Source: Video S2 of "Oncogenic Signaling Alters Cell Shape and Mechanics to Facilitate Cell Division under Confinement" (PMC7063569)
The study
The authors switch on a single oncogene, Ras V12, in MCF10A cells, a non-transformed human epithelial line, and test what it does to cell shape and mechanics during cell division.

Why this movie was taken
It is one of three matched examples (uninduced, Ras on, Ras on plus MEK inhibitor) used to follow individual cells through mitosis. The cells carry Ras V12 fused to the estrogen receptor, activated here by 4-OH-tamoxifen for 8 h. They were plated at low density to limit the influence of neighbours. Left panel: phase contrast. Right panel: fluorescence of LifeAct-GFP (labelled LiveAct-GFP), which reports actin filaments. The printed clock is in minutes, from 0 to 100, over 21 frames (about 5 min apart). Scale bar 10 µm.

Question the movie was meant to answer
How do the shape and actin of a cell with active Ras change over time as it goes through mitosis?

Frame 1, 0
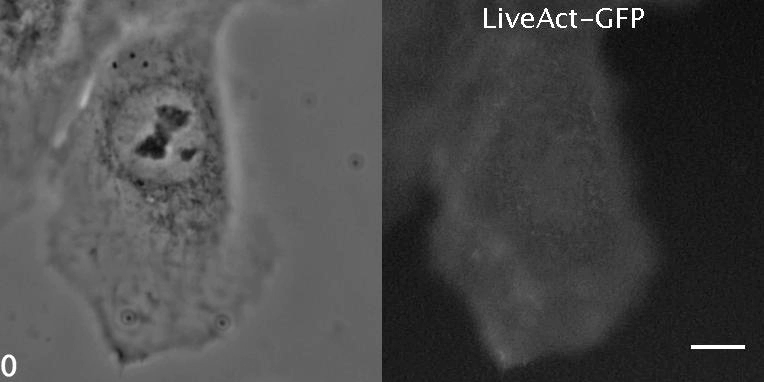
This MCF10A epithelial cell is still in interphase, possibly late G2: its nucleus has a clear envelope and phase-dense nucleoli, which normally disperse as mitosis begins. Granular organelles, probably including mitochondria, crowd around the nucleus, while the cytoplasm beyond them thins into a broad, flat lamella that ends in a pointed corner, probably held by adhesion to the substrate. One side of the cell faces open substrate, but the other lies against neighbours, so contact is reduced rather than absent.

LifeAct-GFP is dim and nearly even, with slight enrichment at the lamella's tip and a few patches. The cell therefore shows no strong cortical actin ring and no prominent stress fibres, although a widefield-like blur over such a thin cell could hide fine filaments.

In animal cells generally, mitotic entry remodels this architecture. Cdk1 activity loosens adhesions, Ect2 activates RhoA, and actin and myosin II build a contractile cortex that, with osmotic pressure, rounds the cell and makes room for the spindle. Oncogenic Ras signals through MEK and ERK, among other routes, to actomyosin and adhesion. If this is the induced cell, about 8 h of Ras activation may already have altered its spreading, but one frame without a control cannot show that. The test is how it rounds, divides and respreads.

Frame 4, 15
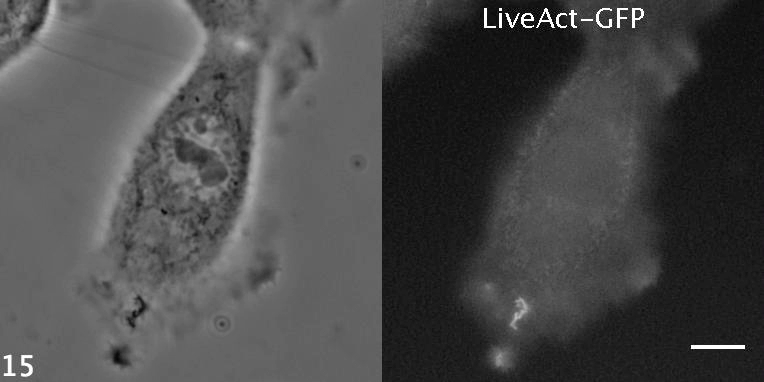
The cell is probably entering prophase and has begun pulling in its spread body. The nucleoplasm turns from smooth to coarse by 10 min, as condensing chromatin would look, while the nucleoli grow paler and lose their shape. They persist at 15 min, so nuclear envelope breakdown is probably incomplete or still ahead.

Retraction is uneven in place and time. The lamella's pointed corner rounds off by 5 min and a gap opens beside the neighbour by 10 min, where either cell could have pulled away. Yet the free flank still pushes a thin lamella outward by roughly 6–9 µm up to 10 min, and LifeAct patches line up across the free-end lamella beside phase-dark, ruffle-like folds. Protrusion is therefore not yet shut off. The sharpest change comes by 15 min, when the body narrows into a thicker, halo-edged spindle and only thin lamella remnants stay spread. There, LifeAct marks a twisted strand and a tip spot, probably collapsed membrane folds or retraction fibres on lingering adhesions.

Fine LifeAct puncta along the flanks may be early cortical actin, though thickening also brightens signal. Loosening adhesion plus rising contractility would explain this, but the frames cannot separate them or assign Ras a role.

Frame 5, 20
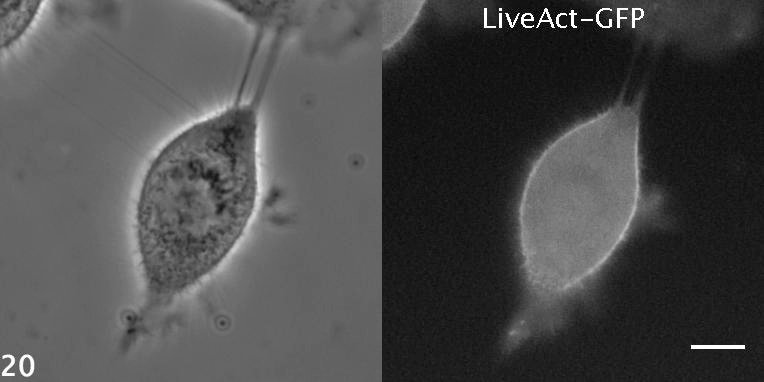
The cell has crossed into the fast phase of mitotic rounding, probably with nuclear envelope breakdown. Within 5 min its nucleoli and clear nuclear outline vanish, leaving a mottled centre where chromosomes cannot be told from organelles.

The body shrinks to a compact, thicker lemon shape, and LifeAct now marks a thin, nearly continuous cortex along both flanks, where there were only scattered puncta. Thickening and viewing the steeper sides edge-on would add brightness, but such a sharp rim supports real cortical actin assembly, as Ect2–RhoA signalling drives in other mitotic cells.

Rounding is held back at the two ends. The cell has pulled off its neighbour but stays joined by taut, LifeAct-positive tethers, probably retraction fibres, and a lamella remnant lingers at the free end. The rim is weaker at both ends, so tension there probably pulls against cortical contraction. The twisted actin strand is gone, resorbed or disassembled.

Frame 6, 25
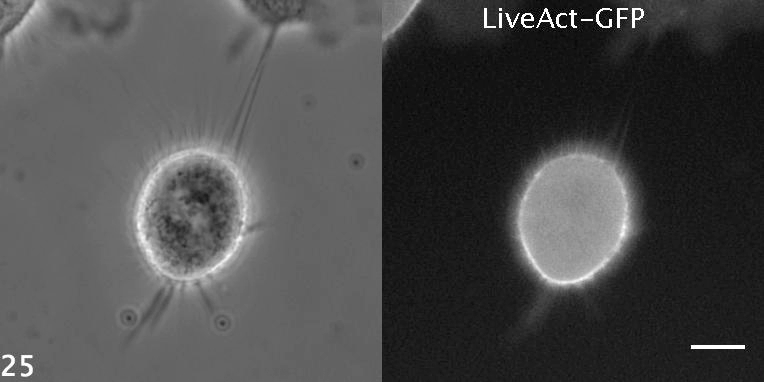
The cell has nearly finished rounding, probably in prometaphase: its two held-back ends have given way, and the lemon has become a slightly oval ball. Most of the shortening is along the old long axis, from roughly 35 to 24 µm, while the width barely changes. The end facing the neighbour withdraws furthest, so adhesion there probably released or yielded to cortical tension.

LifeAct now marks a closed cortex, including both formerly weak ends, and is strongest around the free end. The brighter interior fits a taller cell, so thickness explains some of the gain, but closure of the rim supports a continuous actin shell that can balance internal pressure.

The lamella remnant has resolved into retraction fibres, and a fine fringe surrounds the body. Straight tethers still reach the neighbour, so the cell keeps footholds that could later guide respreading. Dark clumps fill the centre, but no metaphase plate is clear. The speed fits strong contractility, though without the control it cannot be credited to Ras.

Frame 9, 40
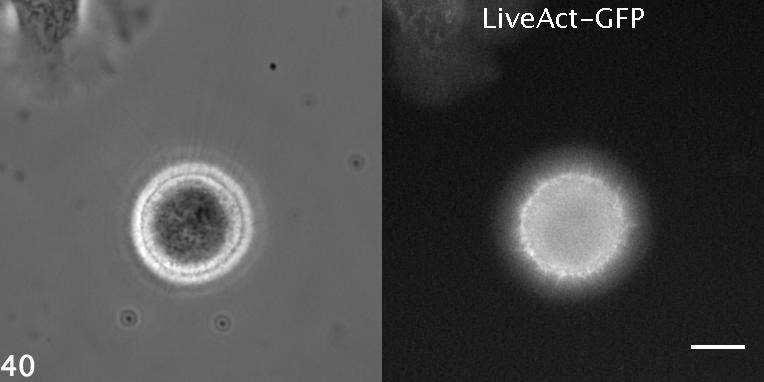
The cell completes rounding by 30 min and then holds as a near-sphere, probably in late prometaphase or metaphase. Its long axis shortens from about 24 to 21 µm, mostly in the first 5 min, and the profile then settles near 20 µm across, as expected when a tense cortex contracts evenly around pressurised cytoplasm. Thickening of the phase halo through 40 min suggests the cell keeps growing taller.

The cell also loses its strongest attachments step by step. As the neighbour moves off, the tethers toward it are thinner and fainter at 30 min but still straight, and only short traces remain by 35–40 min. The free-end fibres shorten by 35 and vanish by 40 min. Ras-active MCF10A cells sever retraction fibres more often than controls (PMC7614879), but ordinary detachment, or fibres leaving focus, could also explain this loss.

LifeAct's smooth rim turns beaded and spiky, and its brightness falls from about 1.4 to 1.2 times the interior. Fibre bases or small cortical folds could cause the beading, but the taller cell's equator has probably left focus. The cell's summed LifeAct signal stays level, so its brightness gives no sign of probe loss and cortical actin need not have fallen. Organelles hide any metaphase plate, and Ras's contribution remains untested.

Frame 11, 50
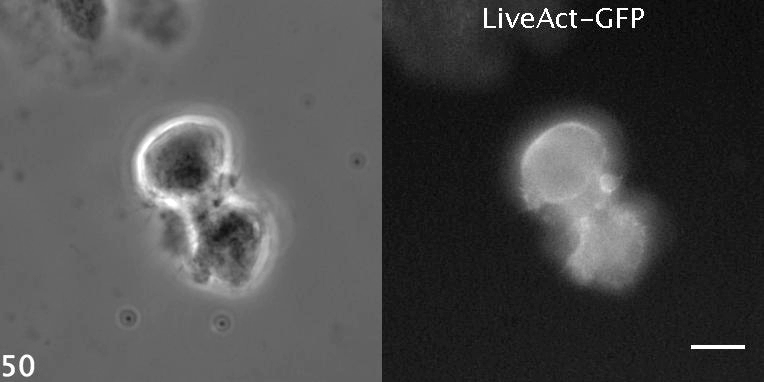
The cell has probably passed through anaphase and is well into cytokinesis. At 45 min it is still one round cell with no furrow, and its LifeAct rim is more blurred, probably because the equator sits higher. By 50 min a deep constriction separates two lobes of similar size, spanning about 33 µm, so most of the ingression fits within one 5-min step. Anaphase itself is hidden by organelles and could have begun just before 45. Furrowing starts about 25–35 min after probable envelope breakdown.

Spindle signals normally focus RhoA and myosin II at the equator to drive such a furrow. No bright LifeAct ring shows at the neck, but it could be out of focus or already narrowed.

The cortex no longer acts as one even shell. One daughter keeps a smooth, LifeAct-lined pole, while the other is lumpy. A LifeAct-rimmed sphere about 3.5 µm wide, probably a bleb being recontracted, bulges beside the neck, and a larger, defocused lobe bulges on the furrow's opposite side. Blebs can vent furrowing pressure where cortex is weak. The lumpy daughter is also less sharp, so the two may sit at different heights, which could exaggerate the asymmetry and would fit a tilted division axis. Ras's role remains untested.

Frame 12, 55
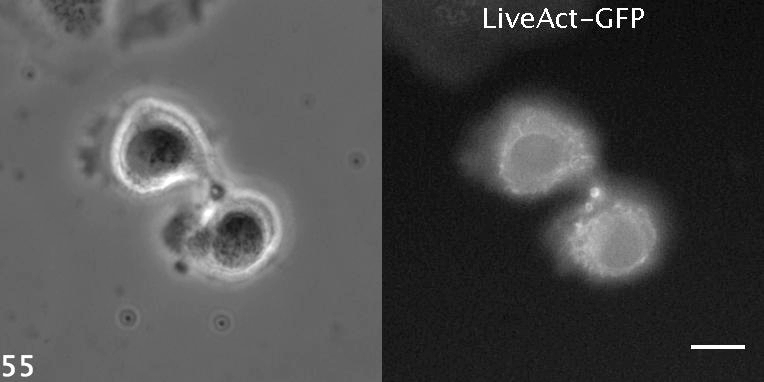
Furrowing is essentially complete: the broad neck has narrowed to a thin intercellular bridge, while the daughters' centres move from roughly 18 to 23 µm apart. The upper daughter tapers into this bridge like a teardrop, so it is probably under tension. Nothing shows abscission, which typically comes much later in cultured cells.

The actin cortex is being reorganised as mitotic contractility probably declines. The smooth polar rim in the upper daughter gives way to a LifeAct mesh of short strands and tiny rings, densest toward the bridge, and the lower daughter shows similar rings on one side. These fit small blebs or membrane folds, though a focus change could expose them. Two LifeAct-bright spheres sit by the bridge, perhaps remnants of the earlier neck bleb.

A LifeAct-poor disc about 10 µm wide lies in each daughter over the dense phase centre, perhaps the re-forming nucleus, but no envelope is resolved. Faint, defocused lobes beside both daughters could be blebs or early respreading.

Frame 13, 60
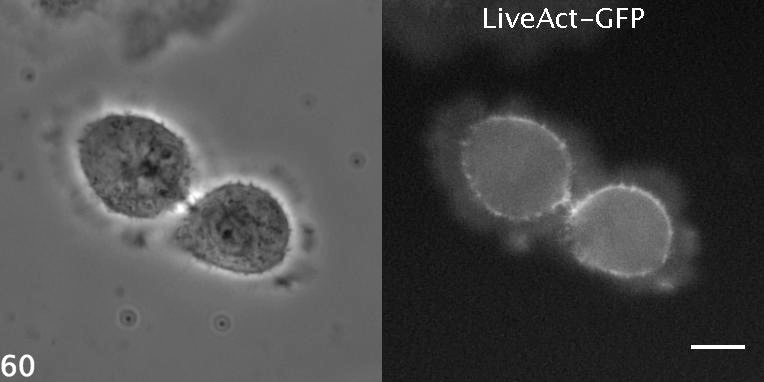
The daughters have begun to flatten and respread while still joined. Their sharp profiles broaden to roughly 17–20 µm across and the thick phase halo thins, as expected when cortical tension falls and adhesion resumes. Beyond these bodies, faint, blurred LifeAct-positive skirts now surround both cells, and their edges away from the sister lie about 7 µm further from each cell's centre than 5 min earlier. They are probably early lamellae on the substrate, lying below the plane that resolves the bodies, with some blebs or ruffles possible. A change of focus could account for part of the sharpening, so the extent of flattening is uncertain.

LifeAct outlines each daughter with a thin, beaded cortex bearing short radial spikes, probably filopodia, retraction fibres or small membrane folds. The earlier mesh is no longer visible; focus and remodelling cannot be separated here.

The daughters' facing ends now nearly touch, with LifeAct concentrated there, though their centres stay about 22 µm apart. The axis joining them has turned by about 17°, so the pair is not held rigidly in place. The bridge is short, a small dark link between two phase-bright spots, so abscission cannot be judged. The interiors are now evenly lit, weakening my reading of the LifeAct-poor discs as re-forming nuclei.

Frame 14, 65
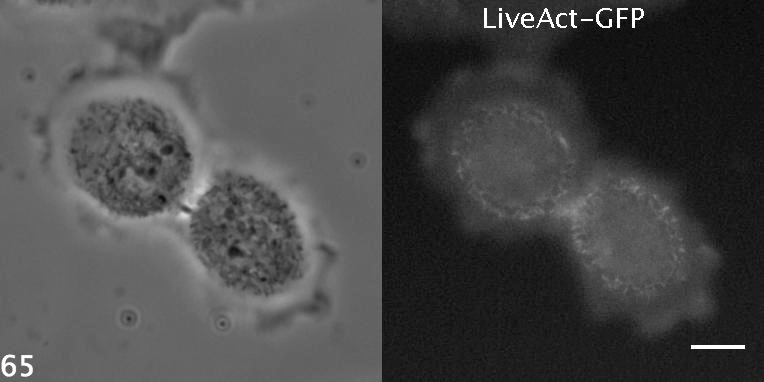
The daughters are clearly respreading: each pushes a broad lamella over the substrate, mostly away from its sister. The faint LifeAct-positive skirts have become near-continuous, with dark, ruffle-like folds at the margins in phase. Their edges gain up to about 5 µm, more in the lower daughter than in the upper, whose lamella now reaches the cells beyond it. Rac- and Arp2/3-driven actin assembly with new adhesions usually powers such spreading.

The thinner halo and bodies widened to about 23 µm fit continued flattening. The LifeAct rim has broken into short, dim strands, so the mitotic cortex is probably disassembling or folding, though focusing on a sloping shoulder would look similar.

The daughters' centres move from about 22 to 26 µm apart, probably by traction. A short dark rod, probably the midbody, spans the re-exposed gap, so they remain joined. LifeAct is still strongest where the sisters face each other, about 1.5 times the body signal. Dark round bodies inside could be nucleoli or vesicles. Prompt respreading is not by itself a sign of Ras: the uninduced example has flat, lamella-ringed daughters within 5 min of its first furrowed frame.

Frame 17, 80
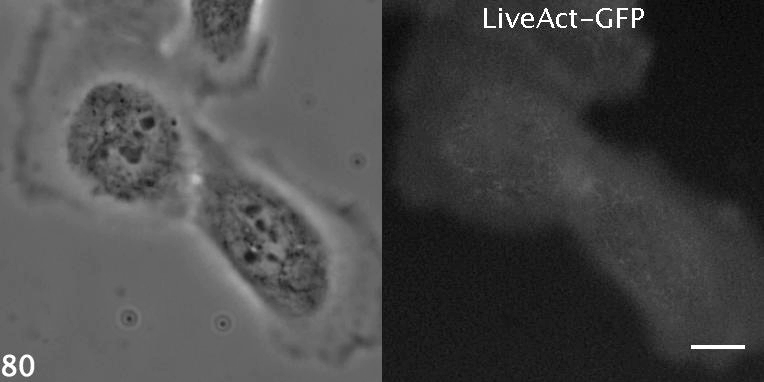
Both daughters are returning to an interphase-like shape, and they do it differently. The lower one stretches from roughly 25 to 32 µm and narrows, sending its lamella away from its sister and along one flank while the opposite flank stays straight and lamella-free, probably under tension. The upper one stays rounder inside a broad lamella, which now meets that of an arriving neighbour. Their centres separate from about 26 to 33 µm, consistent with traction from these lamellae.

The beaded LifeAct rim breaks up by 70 and is largely gone by 75, leaving the bodies dim and even as before mitosis. Cortical disassembly fits, although thinning, focus and bleaching would also lower it. The exception is where the sisters touch: a V-shaped LifeAct band stands about 1.5 times above the bodies at 70 and is still enriched, but more diffuse, at 80. It could be actin at a new cell–cell contact, bridge actin or simple overlap. A transient LifeAct-rich tip in the lower daughter coincides with a ruffle.

The dark bodies sharpen within a paler centre, so they are now more likely re-forming nucleoli, though no envelope is resolved. At 70 a dark link still separates two phase-bright spots at the junction; by 75–80 only one bright spot is left and the midbody is no longer distinct, so abscission remains unproven.

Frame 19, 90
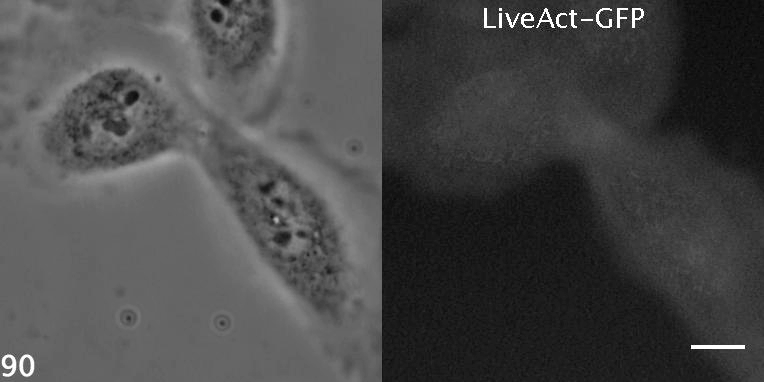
The daughters keep returning to a spread interphase form, now elongating and pulling on each other while still in contact. The lower one's dense body stretches from about 32 to 39 µm, with its leading lamella leaving the field. The upper one withdraws its lamella from the open side by 85 and lengthens as its sister-facing end tapers. Their centres move from about 32 to 36 µm apart, and their open-side edges become smooth, concave arcs meeting at the junction, as expected when traction tenses a contact or residual bridge.

The junction's phase-bright spot is gone by 85, leaving only a small feature that could be a midbody remnant, so abscission is still unresolved. The neighbour advances until its margin lies against or over the junction, and overlap could explain the slight LifeAct gain there.

Elsewhere LifeAct stays dim and nearly even, without clear stress fibres. In the lower daughter, a paler oval now clearly surrounds the dark bodies, strengthening their reading as nucleoli in a re-formed nucleus.

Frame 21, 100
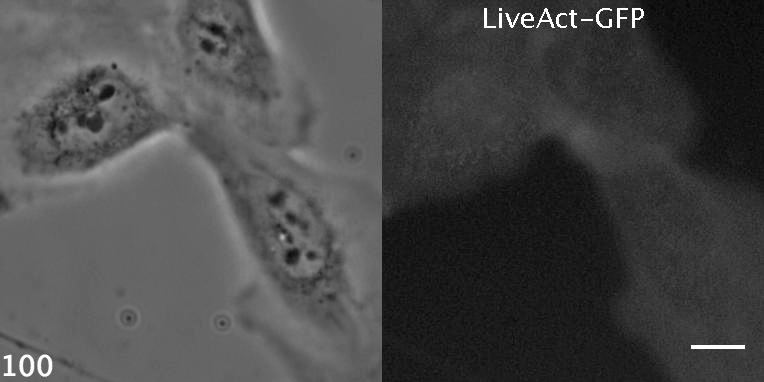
The daughters finish the movie as spread, migratory-looking interphase cells, still pulling apart without visibly separating. Their centres move from about 36 to 44 µm apart, mostly because the upper daughter advances away from its sister. Its body turns from oval to angular and tapers toward the junction, as expected under traction from both sides. The shared open edge remains a taut concave arc whose apex retreats several micrometres. LifeAct is slightly enriched in a narrow band there, which could be contractile actin or overlap with the neighbour. No midbody is resolved, so abscission remains unproven.

The lower daughter also changes its protrusions: a new lamella emerges by 95 and widens by 100 on the distal part of its formerly straight flank, so tension no longer keeps that whole edge quiet.

Pale ovals around compact nucleoli now support re-formed nuclei in both daughters. LifeAct elsewhere stays dim and even. The movie thus shows rounding, division and respreading, but crediting their speed or strength to Ras requires the matched movies.

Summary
A spread epithelial cell divides by turning its actin from a flat, adherent layout into a contractile shell, then reversing this. At 0 min the cell is flat, with nucleoli and dim, even LifeAct. It retracts unevenly, still pushing out one flank until 10 min, and collapses by 15, when its nucleoli persist. By 20 min they are gone, probably marking nuclear envelope breakdown, and a thin LifeAct rim appears. The rim closes by 25 min, and the cell becomes a near-sphere about 20 µm across by 30 min, while its retraction fibres thin and are mostly lost by 40. Ect2–RhoA-driven actomyosin and osmotic pressure power such rounding in other cells (PMC7423972).

The cell is still unfurrowed at 45 min, deeply furrowed at 50, and two daughters joined by a thin bridge at 55. From about 60 min the daughters flatten and extend lamellae, as the LifeAct rim fragments and is largely gone by 75. By 100 min both are spread, with re-formed nuclei, centres about 44 µm apart, and still in contact.

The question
This movie answers the descriptive question clearly for shape and partly for actin. The cell goes from flat (0) through a taut lemon (20) to a sphere (30–45), then furrows (50–55) and respreads (60–100). LifeAct goes from diffuse (0) to a closed cortical rim (25), then to a fragmenting, beaded rim (65) and back to dim signal (75–100), with a weak band left where the sisters touch.

The cell's summed LifeAct signal is level within about 5% from 25 to 55 min, so the brighter sphere mostly reflects a taller, more compact cell; the sharp rim is the evidence for cortical actin. Rim strength after 30 min is confounded by focus, and the furrow's actin ring was not resolved.

The matched examples suggest a Ras effect on rounding but cannot prove it. Just before furrowing this cell is almost circular (length/width about 1.03), the uninduced cell is a larger oval (about 1.5), and the MEK-inhibited cell stays pear-shaped and fixed to a neighbour. Its early LifeAct rim also stands higher above the interior (1.3–1.4 times) than in the other two (1.2 or less), though focus differs. This agrees with a related study reporting that Ras–ERK signalling speeds rounding (PMC7614879). It is one cell per condition, and this treatment is inferred from file order. Faster respreading, also reported there, is not evident here: the uninduced daughters spread at least as quickly. Tension and stiffness were not measured.

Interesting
1. Near-substrate footholds are largely lost, and the mother's axis is not kept. The daughters' axis lies about 50° from her long axis at 50 min and about 80° by 65. In other recordings control daughters re-occupy the mother's footprint, while Ras cells sever retraction fibres and escape it (PMC7614879). Confidence is moderate, since faint or defocused fibres may escape detection. Test: image integrin and paxillin, and compare axes across many cells or on micropatterns.

2. Small LifeAct-rimmed spheres bulge by the neck at 50–55 min, during furrowing, and are not seen in the other two examples. They could be blebs that relieve pressure where cortex is weak. Confidence is moderate for blebs, low for their function or any link to Ras. Test: fast confocal imaging with membrane and myosin II markers, with local changes in contractility.

3. The daughters respread differently, and a neighbour reaches their junction by 90 min while the open edge stays a taut arc. Contact may hold the sisters together, or an uncut bridge may: pulling on the bridge delays abscission in HeLa cells (PMC9730121). Confidence is low. Test: isolated versus contacting pairs, with traction force, E-cadherin and midbody imaging.

